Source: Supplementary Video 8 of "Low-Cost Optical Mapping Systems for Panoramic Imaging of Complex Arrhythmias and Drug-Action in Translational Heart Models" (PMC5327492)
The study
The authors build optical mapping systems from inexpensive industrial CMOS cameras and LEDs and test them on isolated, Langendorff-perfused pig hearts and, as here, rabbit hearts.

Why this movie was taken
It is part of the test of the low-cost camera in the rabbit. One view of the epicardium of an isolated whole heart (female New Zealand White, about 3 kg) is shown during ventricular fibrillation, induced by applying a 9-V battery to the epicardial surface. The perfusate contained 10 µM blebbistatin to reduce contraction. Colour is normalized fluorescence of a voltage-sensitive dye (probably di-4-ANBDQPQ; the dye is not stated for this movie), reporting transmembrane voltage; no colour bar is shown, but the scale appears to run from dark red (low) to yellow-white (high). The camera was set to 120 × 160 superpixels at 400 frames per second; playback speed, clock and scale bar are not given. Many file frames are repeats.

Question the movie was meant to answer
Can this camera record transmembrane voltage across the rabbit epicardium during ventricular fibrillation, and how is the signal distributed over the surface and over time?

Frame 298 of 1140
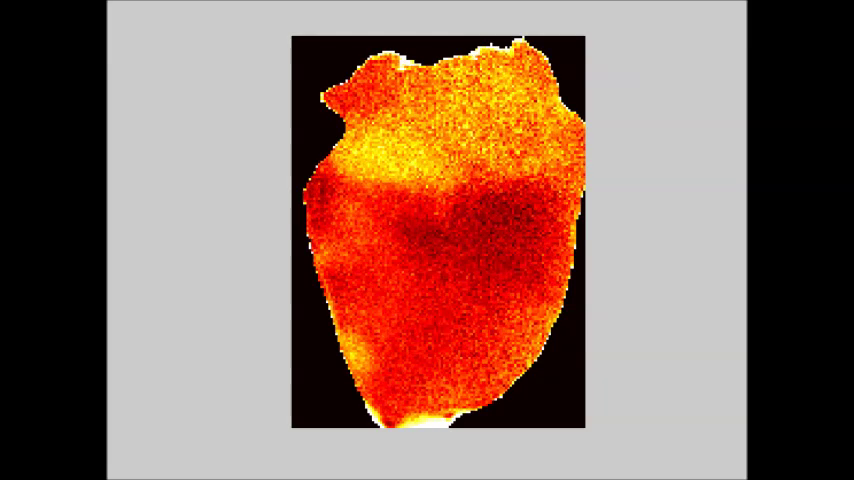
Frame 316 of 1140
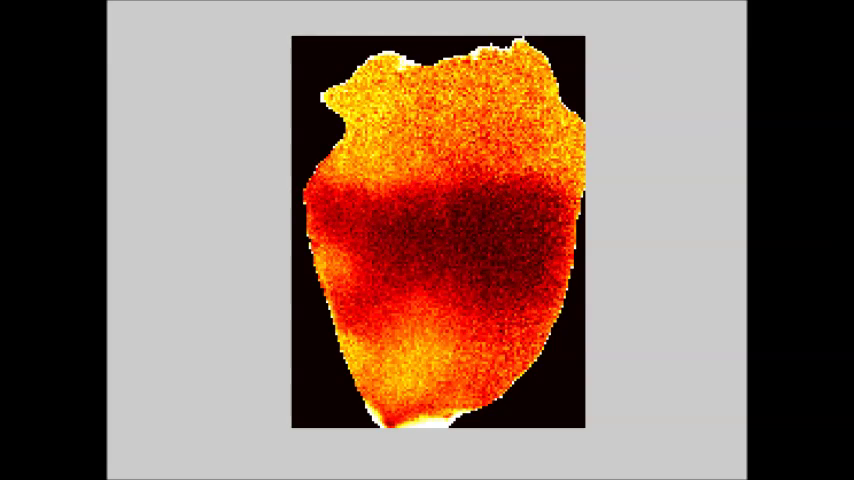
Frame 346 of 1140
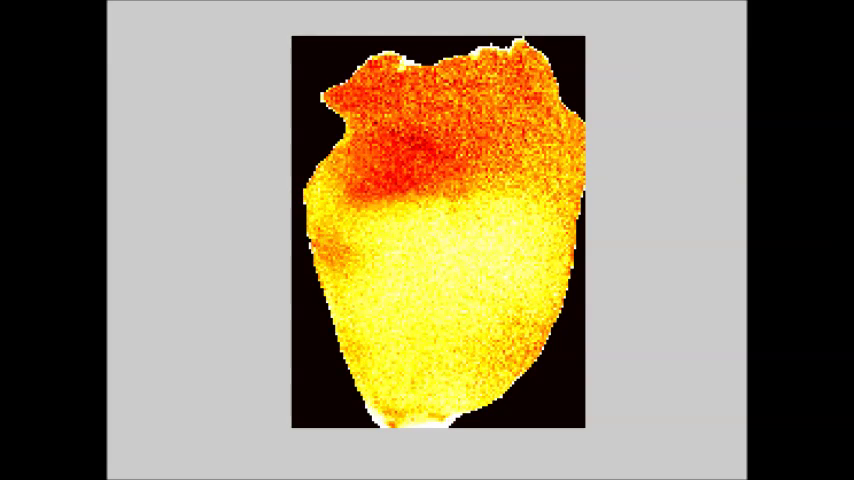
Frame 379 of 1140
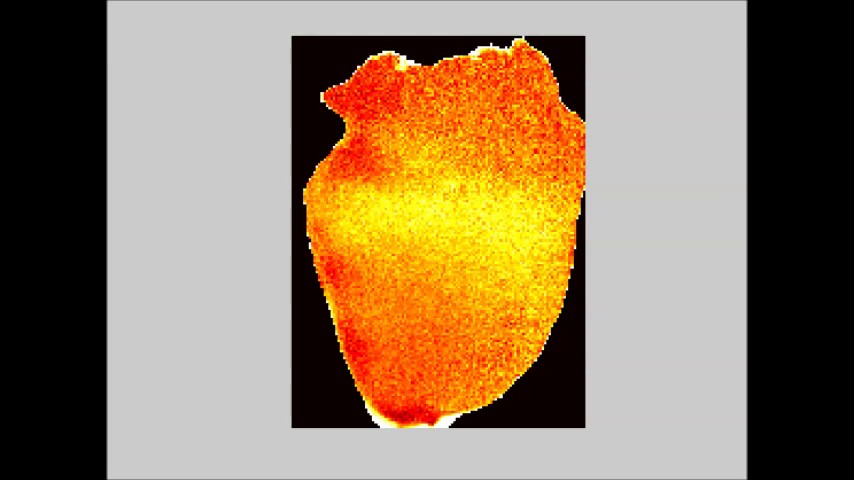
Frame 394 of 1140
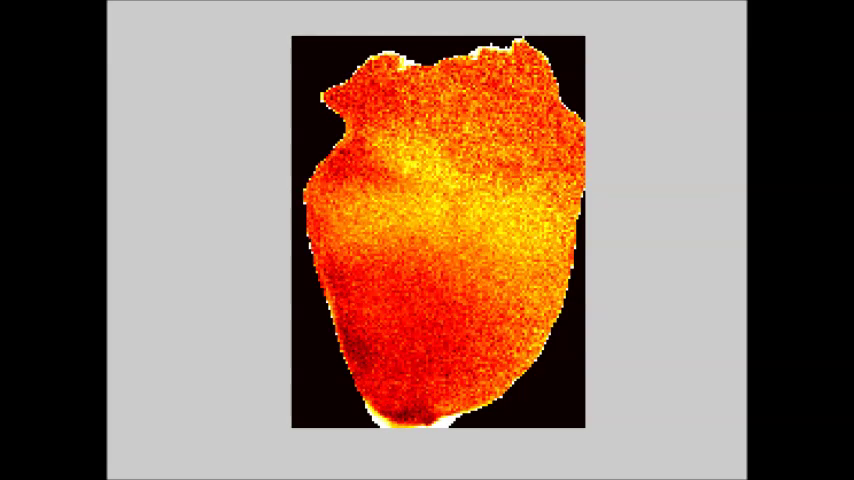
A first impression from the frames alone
Two apical entry sites drift steadily apart in phase, as if one ran on a slightly longer cycle. The near lateral edge fires about 25 file frames before the midline patch around frames 298-316. It leads by about 4 frames near 424, lags by about 4-6 near 618, by more than 20 near 907, and by about half a cycle at 1036-1040, when a thin excited strip lies beside low midline muscle. A nearly monotonic slip over about eight cycles is not what one source feeding both sites by fixed paths would give. From these delays the edge's mean cycle would be roughly 8-10 file frames longer (inference). Two frequency domains, a drifting unseen-side source, or progressively slowing conduction to the edge could each produce it. The last wave (1105) takes in most of the near wall together, which may have reset the slip.

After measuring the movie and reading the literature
Heart edge slips unevenly behind neighbouring muscle
In one fibrillating rabbit heart, a small patch at the lower left edge went from firing half a beat early to firing half a beat late against nearby muscle over ten beats, but unevenly and with changing routes of entry, so one steady, slightly slower source does not explain it and the cause stays open.

The cause cannot be tested in this movie, because the side from which the early waves enter is out of view. What can be measured is a slip. In one rabbit heart the outer muscle of the lower left edge fired 52 file frames before the midline at the first paired beat and 48 after it nine beats later, then returned to 10 at the next beat. The lag grew in 8 of 9 steps. A cycle is about 96 frames, or about 120 ms if the pacing movie sets the clock. When a similar view is paced, cycle lengths are constant at 7 of 7 regions, and in fibrillation the slip is present from 3 to 30 pixels inside the outline, so motion is an unlikely cause.

The slip is not steady: one step is 25 frames and another is zero. The half-cycle end point belongs to the outermost muscle; slightly inboard the last two lags are 21 frames. Edge intervals vary from 95 to 122 frames, which does not fit one source at a fixed longer cycle.

Early on, the outermost muscle led in 4 of 4 beats, and inward spread was clear in 3 of 4. In the first three beats a sharp line separated the patch from muscle on a shorter cycle. This suggests entry from the hidden side. Near frame 320 the neighbours' wave ran smoothly into the patch, and from 407 the two fired nearly together.

Later the tip fired first, and its delay to the edge rose in 5 of 5 steps, from 15 to 48 frames. I first read this as a wave climbing more slowly each beat. A finer test went against that: only 2 of 6 beats climbed smoothly, while 4 of 6 jumped by 9 to 20 frames within a few pixels, and in three beats the edge beyond fired almost at once. A local zone of slow or blocked conduction fits, with Wenckebach-like delay, but so does continued entry from the hidden side. The outward spread in the last two slipping beats held up in only 1 of 2 fits. The link between delay and recovery time is partly arithmetic.

Chance also counts: 3.6% of random site pairs here slip comparably, and more in the noisy pig movies.

I favour hidden-side drive followed by delayed tip waves at about 45%, against two domains throughout at about 33%. The source paper plots no rabbit fibrillation data in the text and figure examined. The nearest opened paper maps frequency and singularities in the same preparation. This is a short, single case of a familiar kind of behaviour.

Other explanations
(a) Two domains, the edge entered from the hidden side throughout with passing 1:1 capture: ~33%. For: inward entry in 4 of 4 early beats, double humps, local period ~100-105 v ~95, jumps and near-simultaneous edge firing in beats 708 and 805. Against: smooth tip-to-edge order in beats 516 and 611, equal beat counts over 407-1100. In 1.4 s a spectral bin is ~0.7 Hz, so the rates are not resolved as separate peaks.

(b) One edge source at a fixed, slightly longer cycle (the reader's title taken literally): ~7%. For: mean 104 v 93 frames. Against: edge intervals range 95-122, slip uneven, entry pattern changes.

(c) Ordinary irregular fibrillation, a run picked by eye: ~12%. For: 3.6% of random rabbit pairs slip monotonically >0.5 cycle; against this midline 536 of 9,533 scored pixels are monotone in 7 of 7 steps and 231 (2.4%) also slip >20 frames, spread over x ~318-552, not only in the patch. Against: a spatially coherent patch with sharp borders.

(d) Motion or display artefact as the cause of the slip: ~3%. Against: constant pacing control, same slip 3-30 px deep. Optical averaging at the curved edge could still produce the half-height double humps.

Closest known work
Nearest opened: PMC7264405 (passages): rabbit heart, optical mapping, fibrillation at 9 ± 2 Hz with blebbistatin, dominant-frequency maps, moving phase singularities. Same preparation and rate (ours ~8.3 Hz). Left over as new: only the beat-by-beat delay sequence at one edge patch, absent from the passages read.

PMC4935945 (passages): simulation in which a spiral wave meets slowly recovering tissue and beats are blocked (dynamical Wenckebach block). Same idea of rate mismatch; differs in being 2:1 block in a model.

PMC4850202 (passages): review of rotors, fibrillatory conduction and frequency gradients, citing Zaitsev 2000; mostly atrial.

PMC13327769 (passages): panoramic rabbit mapping including ventricular fibrillation; no such slip in the passages read.

PMC5934463 (abstract only): changing organisation of human ventricular fibrillation.

From memory, not checked: Zaitsev, Samie and Jalife on domain borders with Wenckebach-like block, and Chen 2000 on rabbit fibrillation, are likely direct precedents.

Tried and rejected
Ever-slower smooth climb along the edge: rejected as stated, 4 of 6 late beats contain a jump. Lost-beat account for 407-1100: rejected, equal beat counts. Cumulative Hilbert phase: ambiguous by whole cycles because of double humps; not used. Phase singularities: transient pairs near the patch border at frames ~40-200 and ~820-1010, filter-dependent, not used as proof. Spectral period map: too coarse for 1.4 s. Pig base rates: loose because of noise and possible atrium.

